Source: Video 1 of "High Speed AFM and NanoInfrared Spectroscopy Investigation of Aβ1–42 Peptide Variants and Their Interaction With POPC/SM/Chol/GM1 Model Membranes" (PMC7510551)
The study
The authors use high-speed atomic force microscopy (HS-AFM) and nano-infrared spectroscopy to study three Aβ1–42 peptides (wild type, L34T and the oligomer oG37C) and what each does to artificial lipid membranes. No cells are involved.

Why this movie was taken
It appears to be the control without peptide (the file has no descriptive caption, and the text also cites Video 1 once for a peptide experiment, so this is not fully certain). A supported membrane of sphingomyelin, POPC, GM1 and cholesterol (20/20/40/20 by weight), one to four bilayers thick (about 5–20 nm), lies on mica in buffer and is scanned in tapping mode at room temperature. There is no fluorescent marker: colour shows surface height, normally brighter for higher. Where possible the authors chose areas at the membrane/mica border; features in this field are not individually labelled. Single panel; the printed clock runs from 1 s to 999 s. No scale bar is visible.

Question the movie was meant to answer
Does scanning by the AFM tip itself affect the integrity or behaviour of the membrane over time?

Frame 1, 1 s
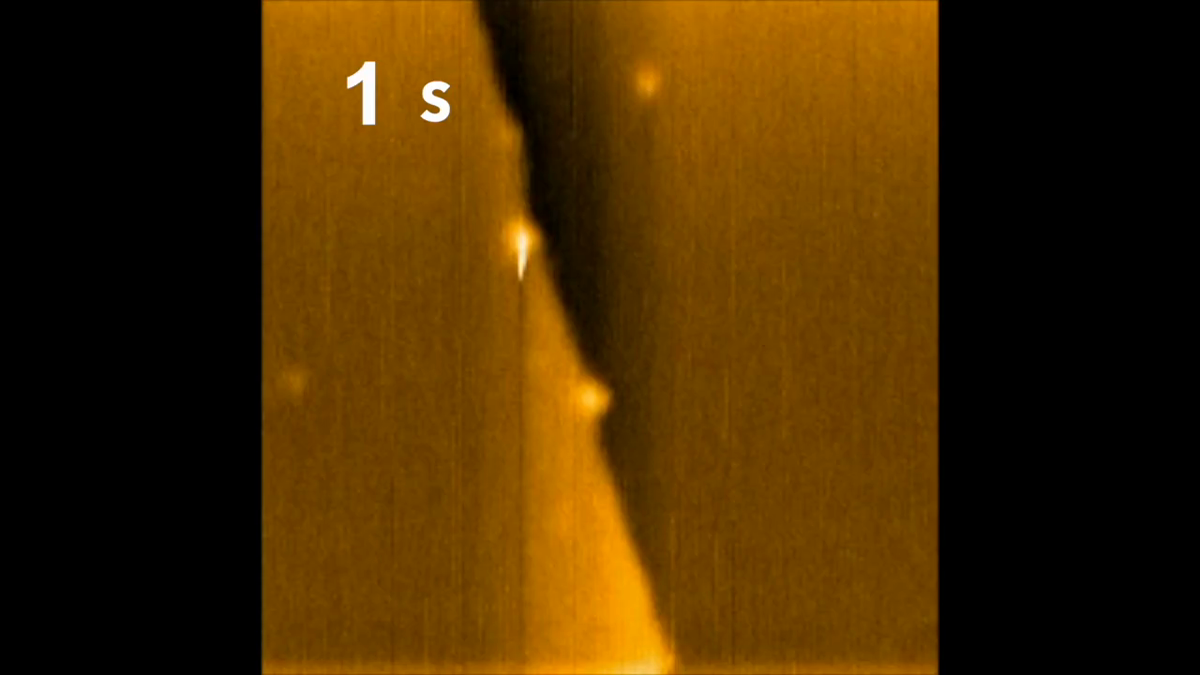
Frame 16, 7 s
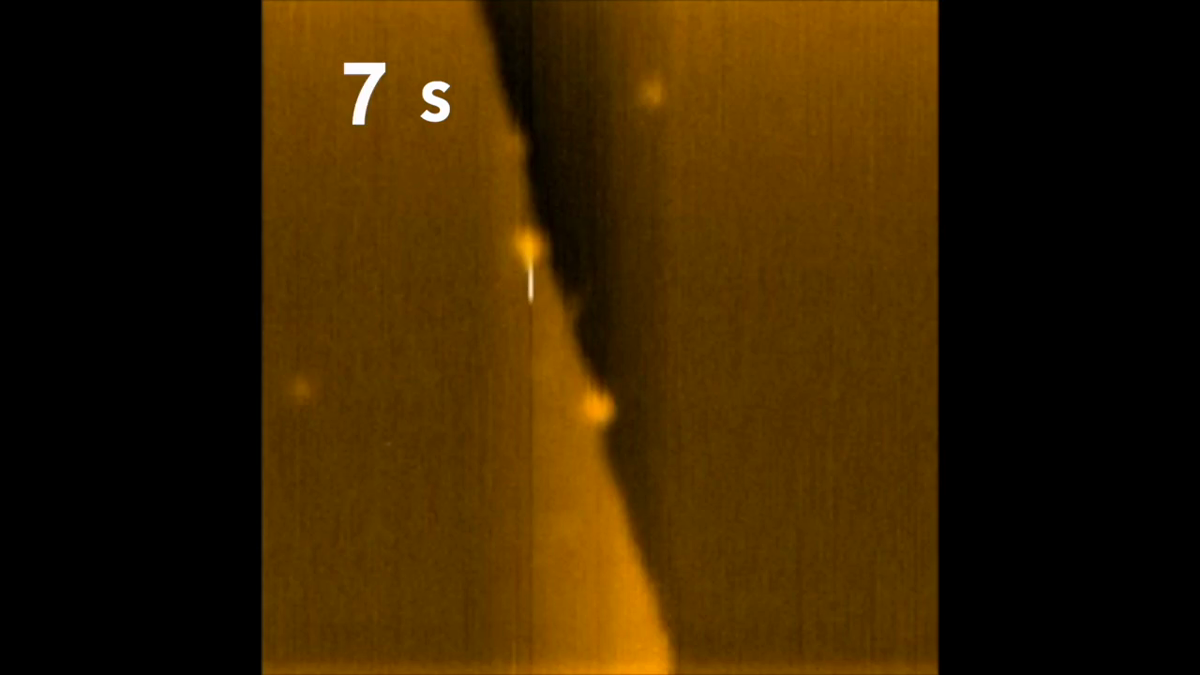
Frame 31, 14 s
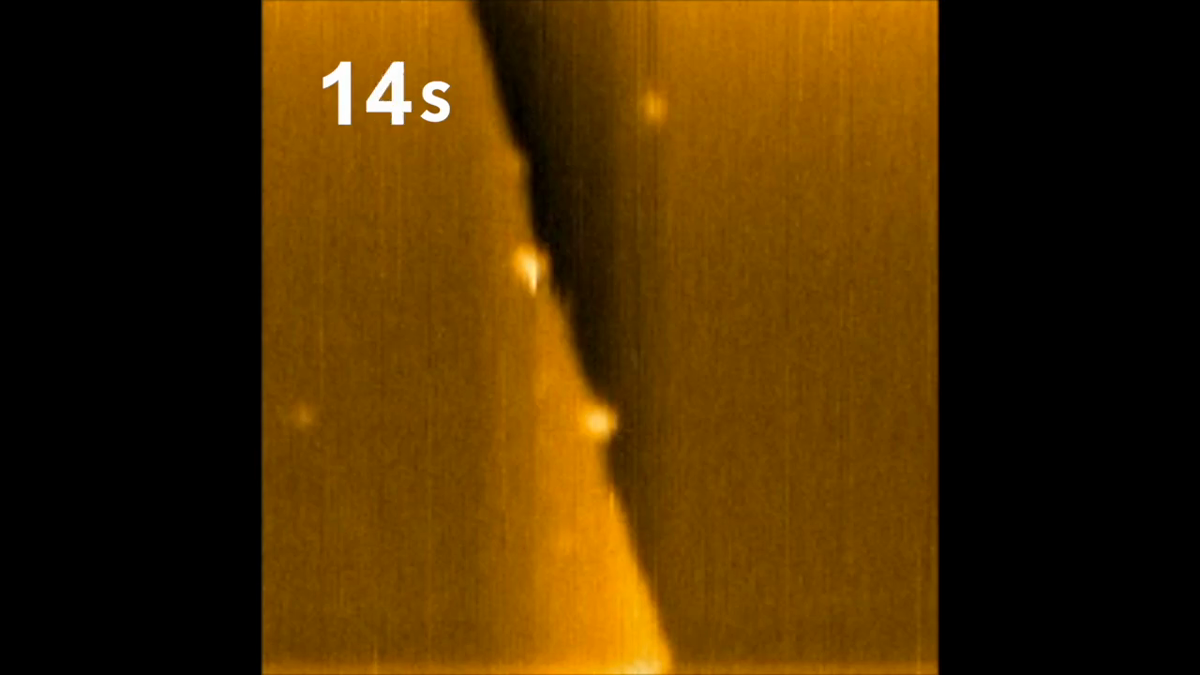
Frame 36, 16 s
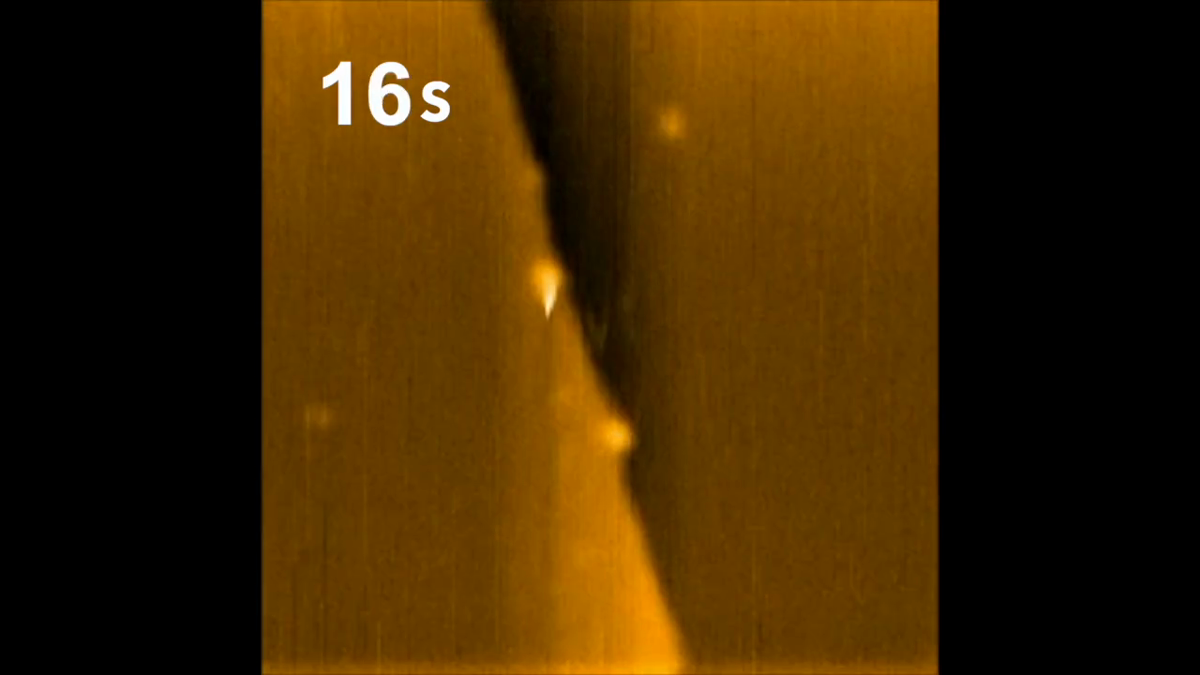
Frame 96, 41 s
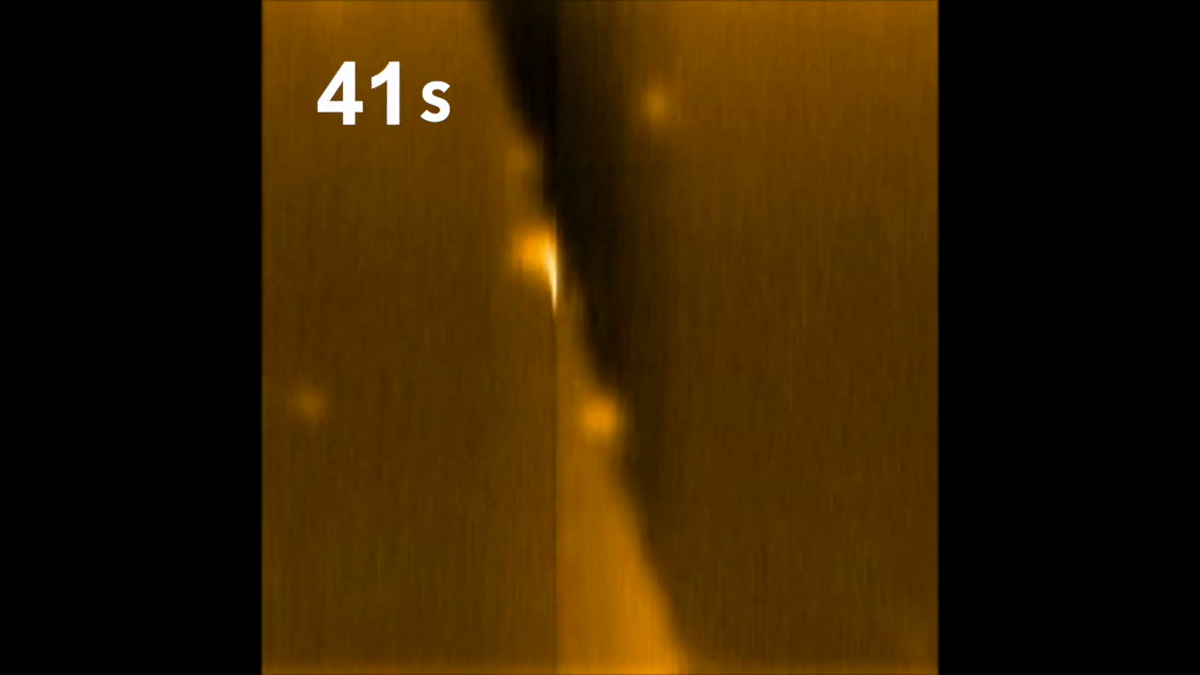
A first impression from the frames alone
The upper border particle appears to grow and stay large, while the lower one returns to its starting width. Seen: at 1 to 16 s the two border particles look about equally wide. Both broaden when the tip blunts. After imaging sharpens at about 888 to 893 s, the lower particle looks about as narrow as at the start. The upper one is still clearly wider in most late frames (907, 914, 942, 999 s), often with a lobe leaning over the rim, though it is narrower at 970 s. The notes do not make this comparison. A tip change shared by both particles should reverse in both. Inference: the upper particle may have gained lipid, flattened, or partly fused with the sheet, and so could be a local lipid reservoir that feeds the restless rim. Main alternative: a secondary bump high on the tip would widen only the tallest object. Widths are by-eye readings from contact sheets.

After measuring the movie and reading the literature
Blunted probe accounts for particle's apparent widening
A speck on the edge of an artificial membrane looks wider to the end of the film because the scanning probe went blunt within the first minute and never fully recovered; its apparent gain in height at the same moment is not explained by bluntness alone and its cause is untested.

Bluntness alone does not explain one part of this finding: the upper rim particle appears taller as well as wider. Why it is taller cannot be tested from an autoscaled video without raw heights, setpoint or force.

The first reader argued from a contrast. Two specks on a membrane rim began equally wide; after the image sharpened near 890 s one was said to return to its old width and the other not. A tip change shared by both should reverse in both.

The upper particle is indeed larger: its area and height exceed every early value in 52 of 52 late scans. But the lower one has not returned. Its widths, those of an isolated particle and the blur of the bare rim also exceed every early value in 52 of 52 late scans. The late sharpening is partial, and the upper particle joins it, with area smaller than any 850-888 s value in 51 of 52 scans. The contrast behind the inference is absent.

Timing is consistent with one common event. The isolated particle's cross-width, lower particle, rim blur and upper particle's area and height pass half-rise within 23-26 s. At matched sharpness, late area is 1.03 times that of 100-400 s, though 1.37 times that of 24-100 s.

I then asked whether the tip change seen on the other two particles could produce the upper particle's spread. A simple paraboloid could not. A shape-free estimate could: it predicts 4010-6268 pixels, against 4791 seen, and widths of 52-67, against 66. The bracket is wide, so it removes the need for real sideways growth without excluding it.

Height is different. Dilation leaves the peak at 1.5-1.6 rim steps; the late peak is 3.3. Soft material offers an ordinary route, since vesicle height depends on imaging force and lipid can coat tips (PMC7396484); feedback overshoot is another (PMC4882144). A bright tail under the upper particle, not the lower, suggests poor tracking. These are inferences. The rulers are imperfect too: the lower particle's fitted height fell against the rim step in 52 of 52 late scans. A true gain of material remains at about one in four.

The paper offers this movie only as evidence that scanning leaves the membrane intact. Figures 1, 5, 6, 7 and 8 do not show this field, and no other movie gives a clean repeat.

I commit to a tip or imaging effect, strongest on the tallest object. What is seen is a persistent probe change and one taller-looking particle; a lipid reservoir feeding the rim is untested and unsupported.

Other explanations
(1) Real gain of height or material by the upper particle during the 18-45 s change, e.g. lipid exchanged with the tip. About 25%. For: height ratio up in 52 of 52 late scans against two rulers; beyond any dilation; no such rise in the lower particle. Against: coincides with the tip change; lateral size needs no growth; rulers disagree (the lower particle fell), height -9% at the recovery. Untested: raw heights, clean tip.

(2) Continued growth as a reservoir feeding the rim. About 5%. For: area 3828 px (46-70 s) to 8254 px (850-888 s), and 1.37x against 24-100 s at matched sharpness. Against: other widths rise too, area falls in 51 of 52 scans after recovery, ratio 1.03 against 100-400 s. No flow into the rim was measured.

(3) High side bump on the tip: could add width and lobe, included in the best explanation; not separately tested, and it cannot raise the top.

(4) Autoscaling alone: rejected for width, since half-widths and fitted sigmas do not depend on a linear display gain; for height it is reduced but not eliminated by normalising.

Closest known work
PMC7396484 (opened, passages only), nearest: liposome AFM; measured height and FWHM change with imaging force, and lipid bilayers can adhere to tips and enlarge them. Differs: force-curve imaging of isolated vesicles, no tip change during a HS-AFM movie.
PMC4882144 (opened, passages only): image dilation by the tip; feedback overshoot and mid-image tip changes lie outside dilation; before/after tip estimates advised. Same principle, no lipids.
PMC7496922 (abstract only): HS-AFM tip effects on streptavidin-biotin.
What is left: only the unexplained height gain of one rim particle. Searches returned no title or abstract opening describing it; that is not proof of absence.

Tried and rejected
Start of movie as a tip-matched reference for its end: rejected, 52 of 52 late scans are blunter on every sharpness reading.
Single-paraboloid dilation: too restrictive; it left upper width unexplained (45 against 66 px), which the shape-free bracket removes; neither explains height.
Regression on tip readings: R2 0.79-0.89 for area but under-predicts late area by about 1.3-1.5x; bulb height R2 0.04-0.05 over the whole movie, so height is not settled. Height over 20-100 s: R2 0.53.
743 s frame as a sharp-tip test: isolated-particle and rim widths are not back to early values.
Rim step from columns near the upper particle: replaced by erf fits, as it fell while the particle's skirt widened.
Video 4 as a control: bump/step about 0.5 for 0-44 s, edge 66 to 21 px and area 5772 to 3912 px between frames 85 and 89, but field and peptide change.

